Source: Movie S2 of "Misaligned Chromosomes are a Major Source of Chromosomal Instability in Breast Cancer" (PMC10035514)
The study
The authors survey mitotic defects in breast tumours, patient-derived organoids and breast cancer cell lines, and use live imaging to follow chromosomes through division. The defect types they score are misaligned chromosomes, lagging chromosomes, chromosome bridges and multipolar spindles.

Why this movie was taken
It is one of four example divisions, chosen to illustrate normal or abnormal mitosis in live cells. The figure legend says T47D human breast cancer cells; the main text cites the same panel for Cal51 cells. No drug treatment is stated for it. Histone H2B-mScarlet labels DNA and EGFP-tubulin labels microtubules, both endogenously tagged. Three panels show the same field: left, apparently H2B in grey; middle, apparently tubulin in grey; right, merge with H2B red and tubulin green. Widefield inverted microscope, 40x. Images were taken every 2 or 5 min in the study; which applies here is not stated. No clock or scale bar is visible, and many file frames are repeats.

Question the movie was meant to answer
How do the chromosomes and microtubules behave as this cell divides, and is the division normal or abnormal?

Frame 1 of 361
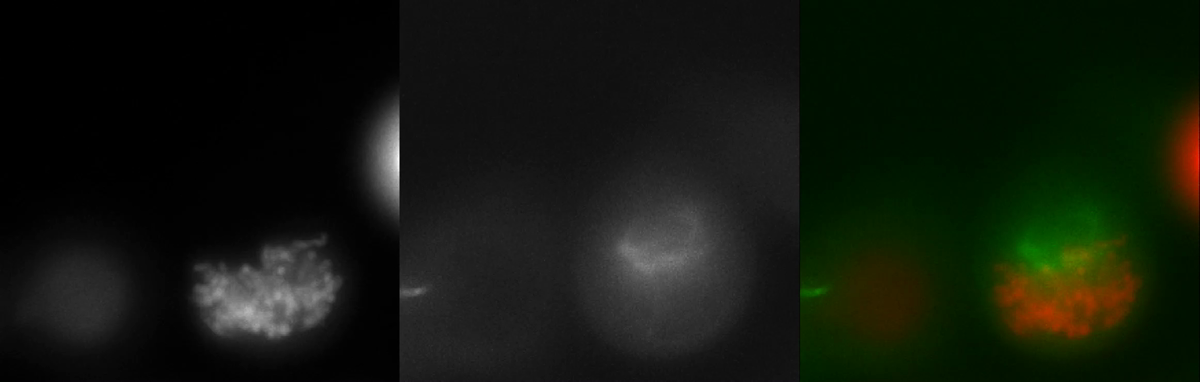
This breast cancer cell has entered mitosis and is most likely in early prometaphase. Its chromatin, reported by H2B, has condensed into separate threads, with single chromosome arms projecting from the edge of the mass, and the cell body has rounded up, as the diffuse tubulin haze shows. The spindle is not yet a symmetrical bipolar structure: tubulin is concentrated in a curved patch along one side of the chromosomes, with a brighter spot at one end that is probably a spindle pole. The chromosomes lie mostly to one side of these microtubules and have formed no plate. This asymmetry is not in itself an error, because chromosomes are often scattered just after the nuclear envelope breaks down. A tilted spindle could also look lopsided in widefield.

In a normal division, two centrosome-based poles move apart, microtubules capture the paired kinetochores of each chromosome, and the chromosomes gather at the equator. The spindle checkpoint delays anaphase until kinetochores are attached. The movie tests whether this cell achieves that, or leaves chromosomes misaligned, lagging or bridged, or builds extra poles.

The neighbours' smooth, out-of-focus H2B signals suggest interphase nuclei. The short tubulin bar near one may be a midbody left from an earlier division.

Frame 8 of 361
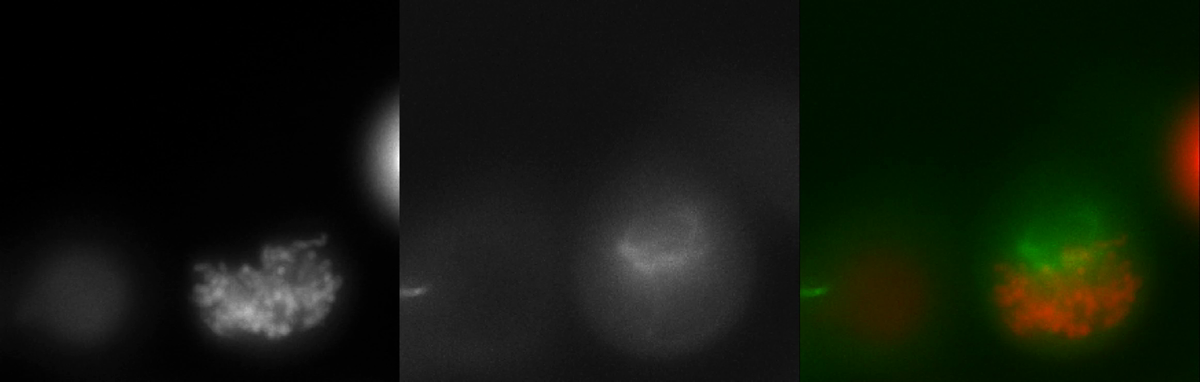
The cell has not visibly moved on from its prometaphase-like state. The H2B-labelled chromosomes keep the same outline down to the single arms projecting from the mass, and the tubulin patch still curves along one side of them with its brighter end in the same place.

This stillness should not be read as a mitotic arrest. Living prometaphase chromosomes normally jostle as microtubules capture and lose kinetochores, so an unchanged pattern of arms fits a single time point held over repeated file frames better than a stalled spindle. The interval therefore says nothing about whether the spindle checkpoint is delaying this cell, or whether the one-sided arrangement will resolve into a bipolar spindle with a plate. The first informative change will be the chromosomes shifting relative to the tubulin, or a second pole becoming distinct.

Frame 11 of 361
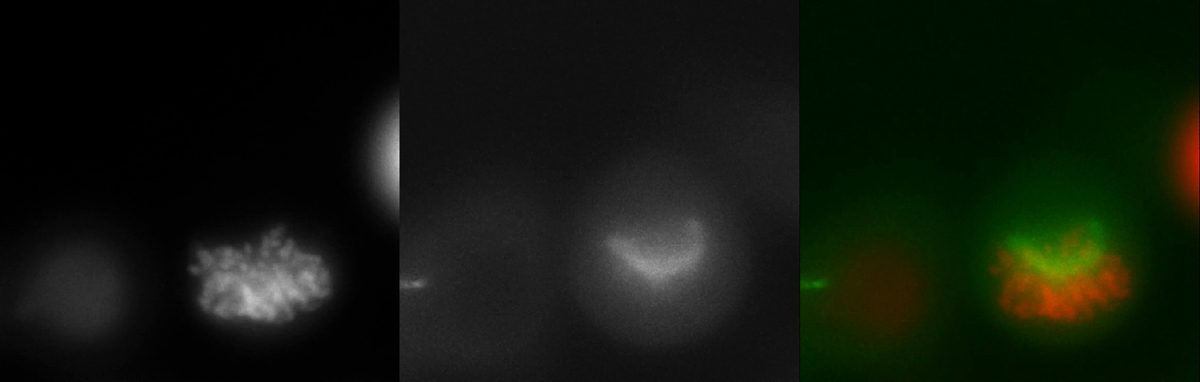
The cell is building its spindle and gathering its chromosomes, so this is prometaphase in progress, and the earlier stillness was probably repeated frames. Tubulin has gone from a faint, lopsided patch to a stronger crescent with two distinct horns, which fits more microtubules being nucleated and bundled. The horns may be two poles of a bent bipolar spindle. The brightest tubulin, however, lies at the middle of the curve against the chromosomes, so a tilted spindle or an additional pole there remains possible.

The H2B-labelled mass has become more compact, and the long arm that trailed from one edge is no longer visible, while other arms now project across the tubulin crescent. Microtubules capturing kinetochores, together with motors pushing on the arms, would probably cause this reshuffling. Most chromatin still lies on the convex side and no plate has formed, so chromosomes off the equator cannot yet be called misaligned.

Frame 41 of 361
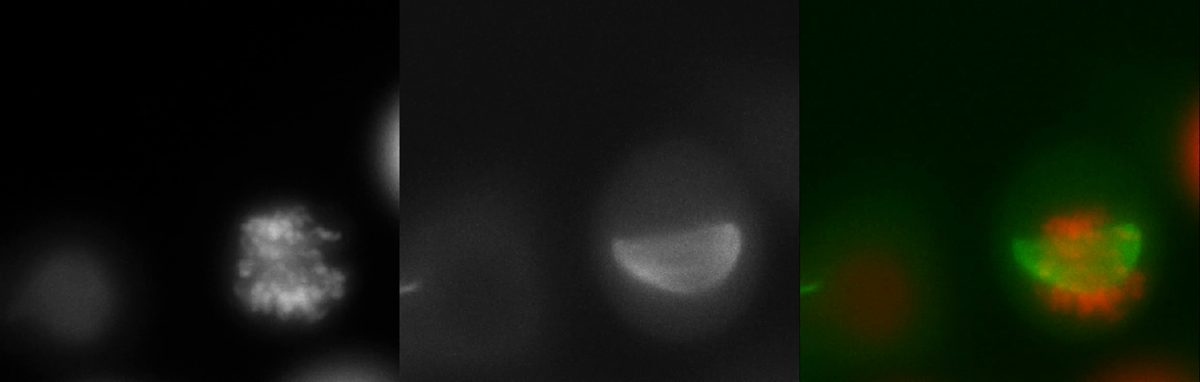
The cell has turned its bent microtubule array into a broader, largely bipolar spindle and is congressing its chromosomes, so it is in mid-to-late prometaphase. Tubulin has filled out from a thin crescent to a half-moon with bright ends on opposite sides of the cell, probably the two poles. That weakens the earlier suggestion of an extra pole at the middle of the curve, although the spindle is still bowed.

The H2B-labelled chromosomes first spread around the spindle as a rosette with a dimmer centre, then drew in from the pole sides into a broad band across the pole-to-pole axis. Kinetochore attachment and motors such as CENP-E, with polar ejection forces on the arms, probably drive this. The two dense chromatin zones are not separating sisters: they lie across the spindle axis, as expected for a chromosome ring seen obliquely. Arms still project toward one pole, so alignment is incomplete but not yet abnormal.

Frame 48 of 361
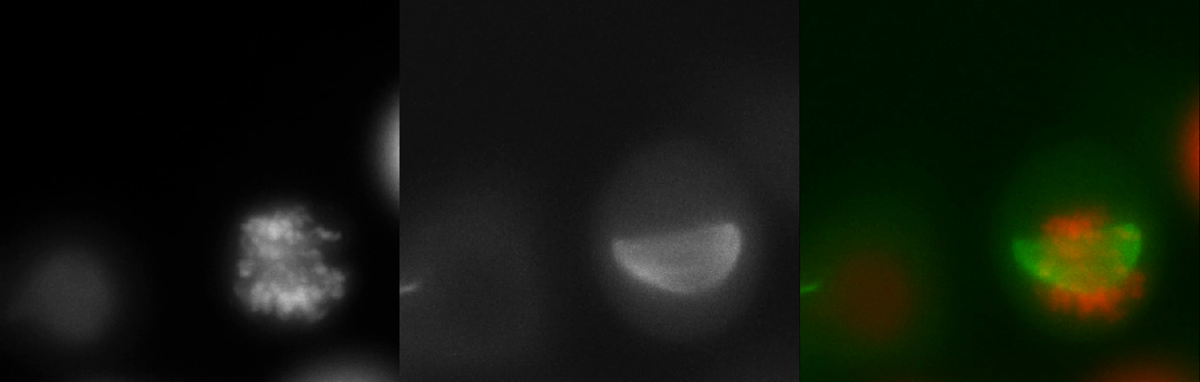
The cell shows no progress here: it remains in mid-to-late prometaphase, with the bowed, two-ended spindle and the H2B-labelled chromosome band unchanged, including the single arm reaching toward one pole. As with the earlier still stretch, an arrangement preserved down to individual arms points to one time point repeated in the file, so it is no evidence of a checkpoint delay or of a chromosome stuck near the pole.

What the held view does show is that alignment is unfinished. Chromatin still extends over much of the spindle's length, and the projecting arm overlaps the tubulin near that pole. It could belong to a chromosome that is still congressing, or be a long arm trailing from one whose kinetochores are already near the equator; H2B alone cannot separate these. Whether it joins the plate before anaphase will decide if this chromosome counts as misaligned.

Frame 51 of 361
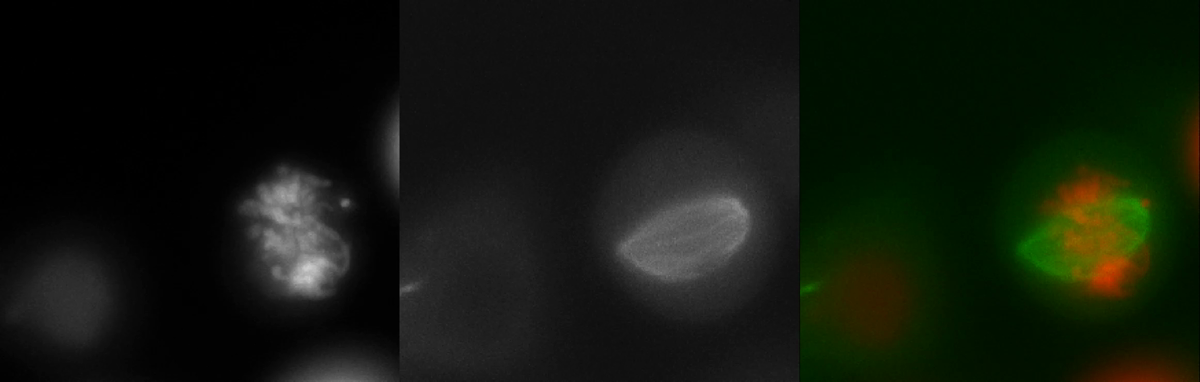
The cell now has a clearly bipolar, fusiform spindle, but it has not finished aligning its chromosomes, so it remains in late prometaphase. The bowed tubulin half-moon has become a lens with distinct lengthwise fibres, probably kinetochore and bridging bundles, converging on two opposite ends. This further weakens the idea of an extra pole, although one end is blunter than the other. The spindle has also turned slightly or come better into focus, and the H2B-labelled band has tilted with it, as expected if the chromosomes are attached to it.

The band is still ragged: a long, thin arm curves along one flank of the spindle, and a small H2B-positive body sits apart from the mass beside the blunter pole. This may be a chromosome that has not congressed, perhaps the one whose arm reached that way earlier, or a fragment or an arm tip seen end-on. It is a candidate misaligned chromosome, but only its position at anaphase would settle that.

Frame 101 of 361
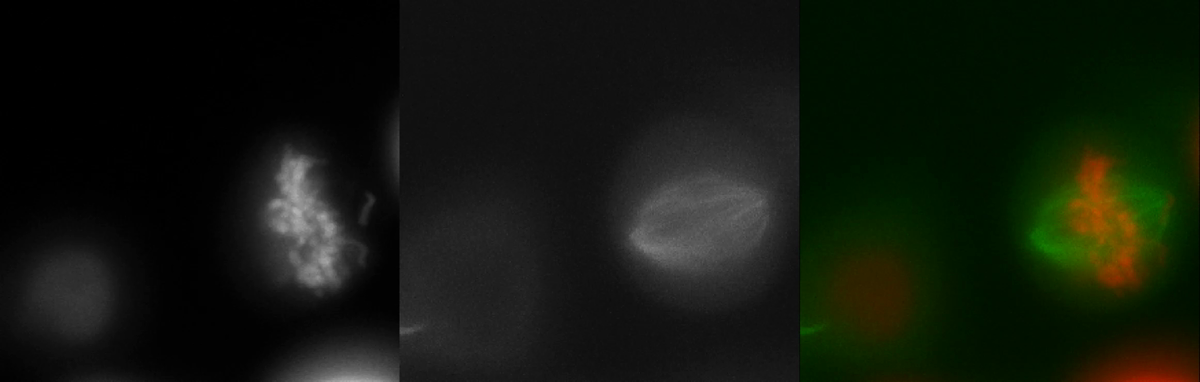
The cell has gathered most of its chromosomes into a metaphase-like plate, but at least one stays stranded at a spindle pole. The H2B-labelled band now crosses the middle of a bipolar spindle. The small body beside the blunter pole has resolved into a separate rod that stays there while the other chromosomes reshuffle, so it is not merely an arm tip, as I allowed earlier. It is probably a whole chromosome, attached to one pole only or not stably attached, and now a strong misalignment candidate.

A second small body appeared near the opposite pole, and later a blurred projection reached that way. Neither is distinct now, so that chromosome may have joined the plate or left focus. The plate broadened midway while the spindle looked shorter and rounder, then narrowed again, which fits a rocking spindle better than lost alignment.

Sister chromatids have not separated. An unsatisfied spindle checkpoint could explain this, but no checkpoint protein is labelled.

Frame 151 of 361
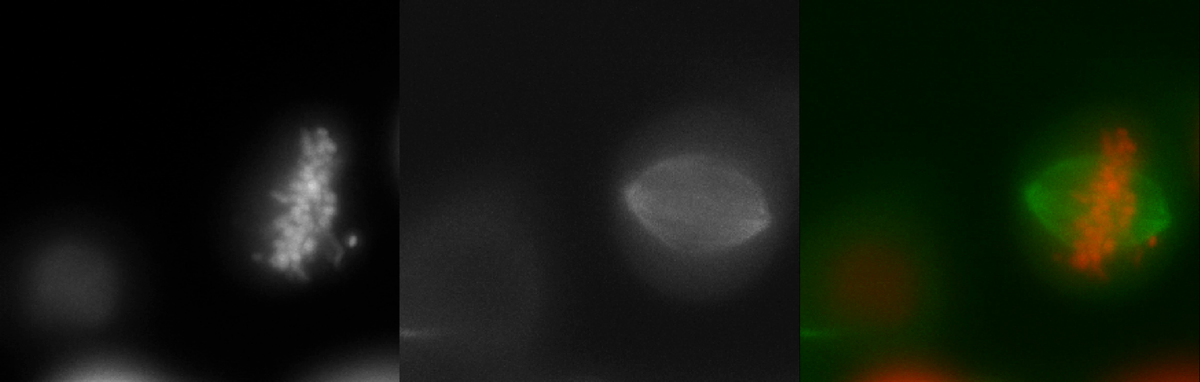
The cell is tightening its metaphase plate but still cannot keep every chromosome on it. The spindle has rotated, and its formerly blunter end is now a sharp, focused pole, so an extra pole looks still less likely. The H2B-labelled plate turned with the spindle and narrowed, as expected if most sister kinetochores are attached to opposite poles.

The detached rod near that pole did not stay put: it first gave way to an arm joined to the chromosome mass, and for a time no separate body was visible. "Stranded" in my last note was therefore too strong. Two small bodies then reappeared on the same side, and one compact, bright body now lies near the pole, beside a faint curved arm. This may be the same chromosome failing to hold its alignment, or a different one; rotation and overlap in widefield prevent tracking it.

Sisters remain together. Continued checkpoint signalling from an unattached kinetochore would explain that, but this is inferred.

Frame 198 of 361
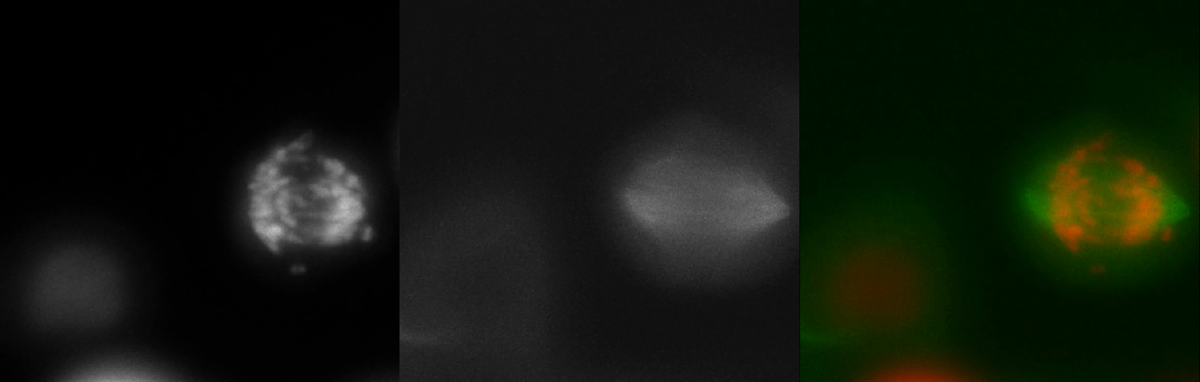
The cell has entered anaphase with chromatin still off the plate. The H2B-labelled plate first tightened into a compact bar, then broadened with fine streaks along the spindle axis, and has now split into two arcs moving toward opposite poles. Separase probably cut cohesin once APC/C became active, and shortening kinetochore fibres pull the sisters apart. Tubulin is concentrated in two polar fans in a slightly longer spindle.

The small body beside the pole persisted through anaphase onset and now lies just poleward of one arc, so it is probably a truly misaligned chromosome. Whatever checkpoint signal I inferred from it did not hold anaphase back at this point: its kinetochores may have been attached to one pole, or it may be a fragment lacking kinetochores.

A second body, a faint pair of dots, lags near the equator outside the main mass, perhaps barely separated sisters or a fragment. H2B strands also span the midzone; these could be trailing arms, lagging chromatids or bridges.

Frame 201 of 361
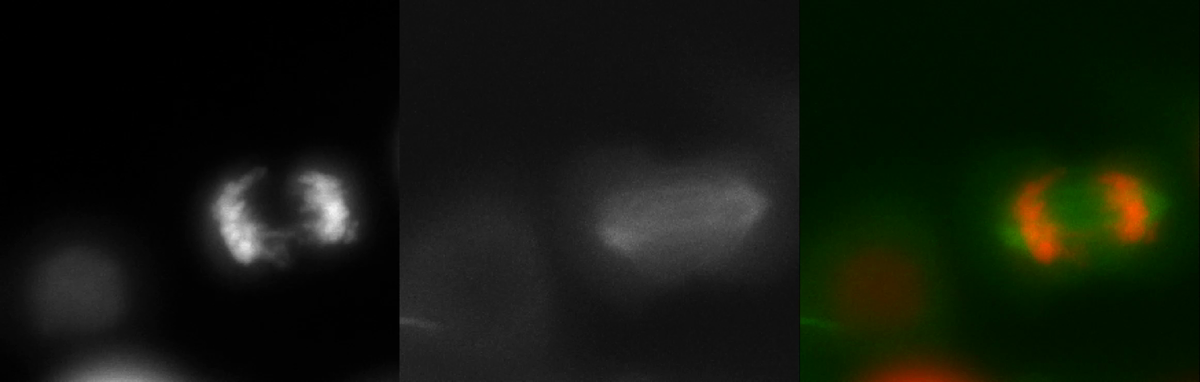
The cell is pulling its sister chromatid sets apart, in mid-anaphase, but leaves some chromatin behind between them. The two H2B-labelled sets have become dense crescents with a wider gap and lie closer to the poles, while the spindle is only slightly longer. That fits mainly kinetochore-fibre shortening (anaphase A), with some pole separation. Tubulin now fills a narrower spindle between the sets, probably including overlapping midzone microtubules.

Most strands that crossed the midzone have cleared, so they were probably trailing arms. Along one flank, however, a faint strand reaches from one set toward the other beside a diffuse chromatin patch. This could be a lagging chromatid or a bridge; continuity across the gap is not clear. The faint paired dots are no longer distinct and may have joined this patch or left focus.

The polar body now abuts the poleward side of its neighbouring set, so it may be included in that daughter nucleus, perhaps with both sisters.

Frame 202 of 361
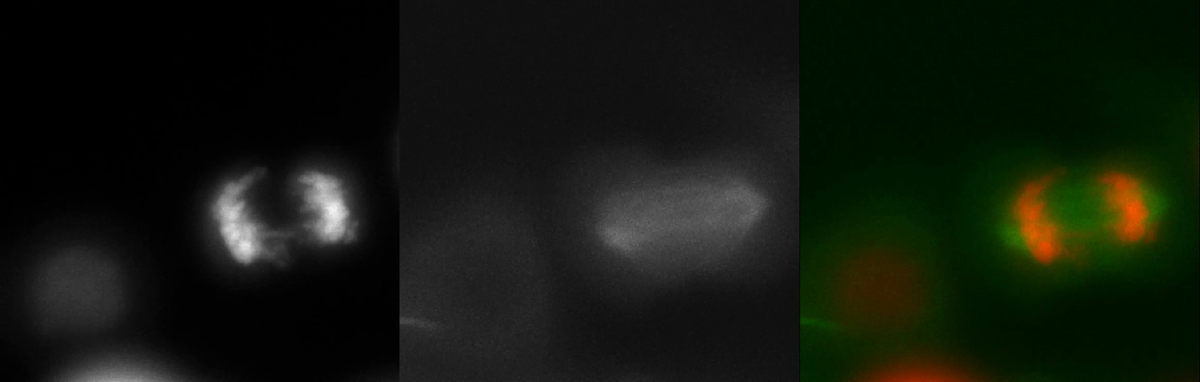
The cell has not visibly moved on from mid-anaphase: the two H2B-labelled chromatid sets keep the same gap and ragged outlines, and the tubulin-labelled spindle keeps its length and its two polar ends. Separating chromatids normally keep moving, so this exact match most likely means one time point is repeated. It is not evidence that segregation has stalled.

The faint strand and diffuse chromatin along one flank of the midzone are also unchanged, so this interval cannot separate the explanations for them. A lagging chromatid, often held by microtubules from both poles through one kinetochore, would tend to stay as a discrete body between the sets. A bridge would stay joined to both sets and stretch as they part, whereas a trailing arm would be drawn into its own set. Further separation is needed to tell which applies.

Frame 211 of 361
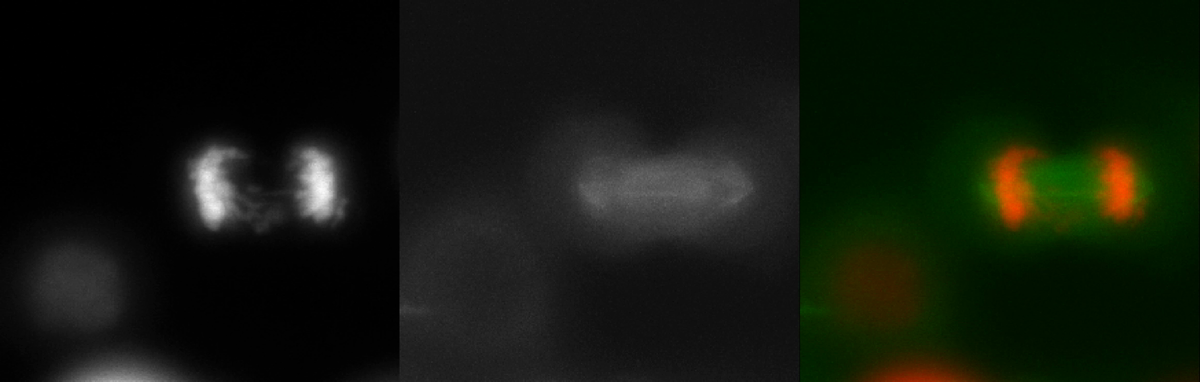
The cell continues through anaphase, and chromatin is now more clearly left between its separating sister sets. The two H2B-labelled sets have straightened into denser, nearly parallel bars with a wider gap, while the spindle has lengthened only slightly, so chromosome-to-pole movement probably still contributes alongside modest pole separation. Tubulin now fills the space between the sets with a bright lengthwise fibre, consistent with antiparallel midzone microtubules bundling, probably through PRC1 and kinesins, which are not labelled here. Cytokinesis also appears to be starting: the tubulin haze that marks the cytoplasm is roughly a fifth narrower at the equator than over the sets, with a clear notch on the flank opposite the stray chromatin and little change on the other.

The diffuse chromatin along one flank has spread into faint clumps that stay in the gap, which weakens the trailing-arm explanation and favours one or more lagging chromatids. Separately, a thin strand runs from one set across much of the gap toward a small faint body, as stretched chromatin would. A bridge is plausible, but continuity to the other set is unclear.

The polar body still hugs the poleward side of its set.

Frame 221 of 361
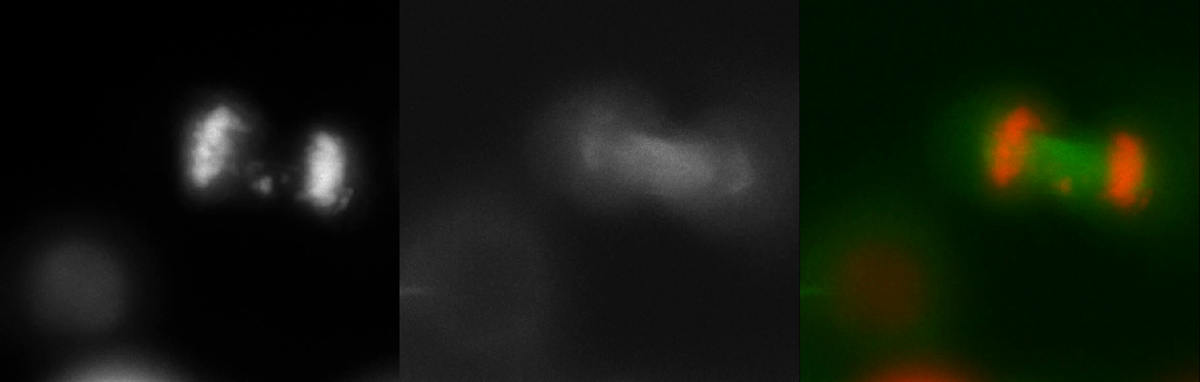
The cell is in late anaphase, with its cleavage furrow deepening, and has left a discrete piece of chromatin behind in the spindle midzone. The faint clumps have given way to a compact, brighter H2B body between the sister sets, with one or two dimmer spots nearby. It shows no clear connection to either set, which favours a lagging chromatid or a fragment; merotelic attachment, one kinetochore held from both poles, is a likely cause but kinetochores are not labelled. The thin strand is no longer visible, weakening the case for a persistent bridge, although it may have retracted, broken or left focus.

The sister sets have moved only slightly farther apart and have smoother edges, consistent with arms being drawn in and compacted. Tubulin is now strongest between them and weaker at the poles, as expected when kinetochore fibres disassemble and a central spindle forms. The haze around it is now pinched on both flanks, to about a quarter less than its width over the sets, though still more deeply on the flank away from the stray chromatin. The whole spindle has tilted, carrying both sets with it.

The polar body remains outside its set, so its inclusion in that daughter nucleus is still unsettled.

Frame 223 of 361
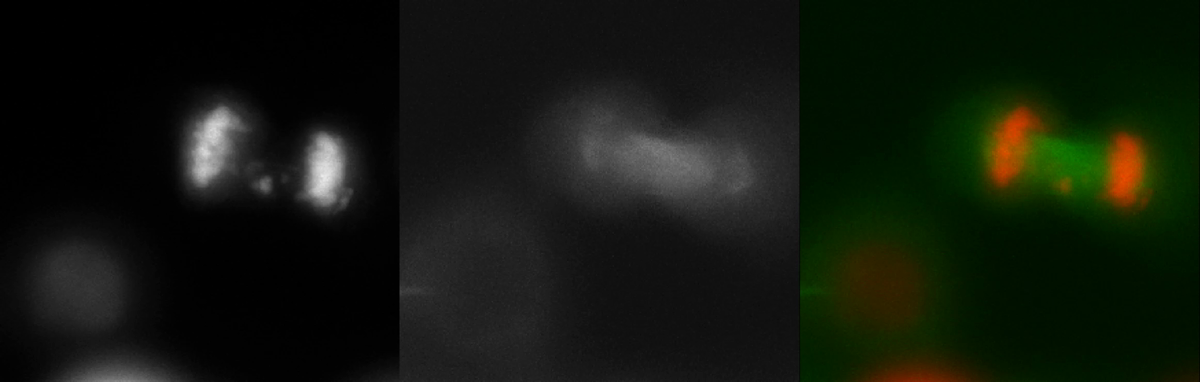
The cell has not visibly moved on from late anaphase: the H2B-labelled sister sets, the body left in the midzone with its dimmer spots, and the body outside one set all keep their places. As in earlier still stretches, this is one time point repeated, so it does not show that the lagging chromatin is stuck or that the spindle or furrow has stopped.

The held view places the stray chromatin relative to the furrow. The tubulin haze that marks the cytoplasm dips in sharply level with the midzone on one flank and more shallowly on the other, and the midzone body lies on the shallower flank. In animal cells the central spindle and astral microtubules position RhoA activation, which drives an actomyosin ring there; neither is labelled, and out-of-focus haze makes the cell edge uncertain. If the furrow closes, the midzone chromatin will have to go to one daughter or be caught between them.

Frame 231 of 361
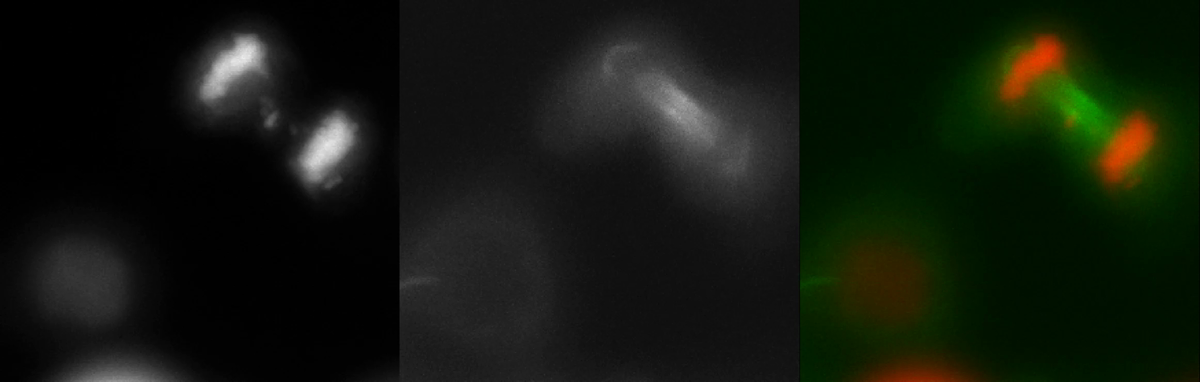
The cell is late in anaphase, assembling a central spindle while the chromatin left behind stays near the equator. Tubulin has condensed from a broad haze between the sister sets into a narrow, bright lengthwise bundle, as expected when antiparallel microtubules are cross-linked. A thin tubulin arc also curves around the poleward side of one set, perhaps microtubules of the reorganising pole. The whole spindle has swung round by about 30 degrees, but the sets are only slightly farther apart, so elongation is slow.

The midzone H2B body has kept its place about halfway between the sets while becoming slimmer and dimmer, with a faint patch trailing toward one set and another spot nearer the other. This supports lagging chromatin, although rotation or defocus could explain the dimming. No continuous bridge is visible.

The polar body still sits as a separate clump against its set. The deeper indentation of the tubulin haze is now on the flank that carries the midzone body, the one that was shallower before. The furrow is probably advancing there too, although the cell bending toward that side would exaggerate it; completed ingression is not visible.

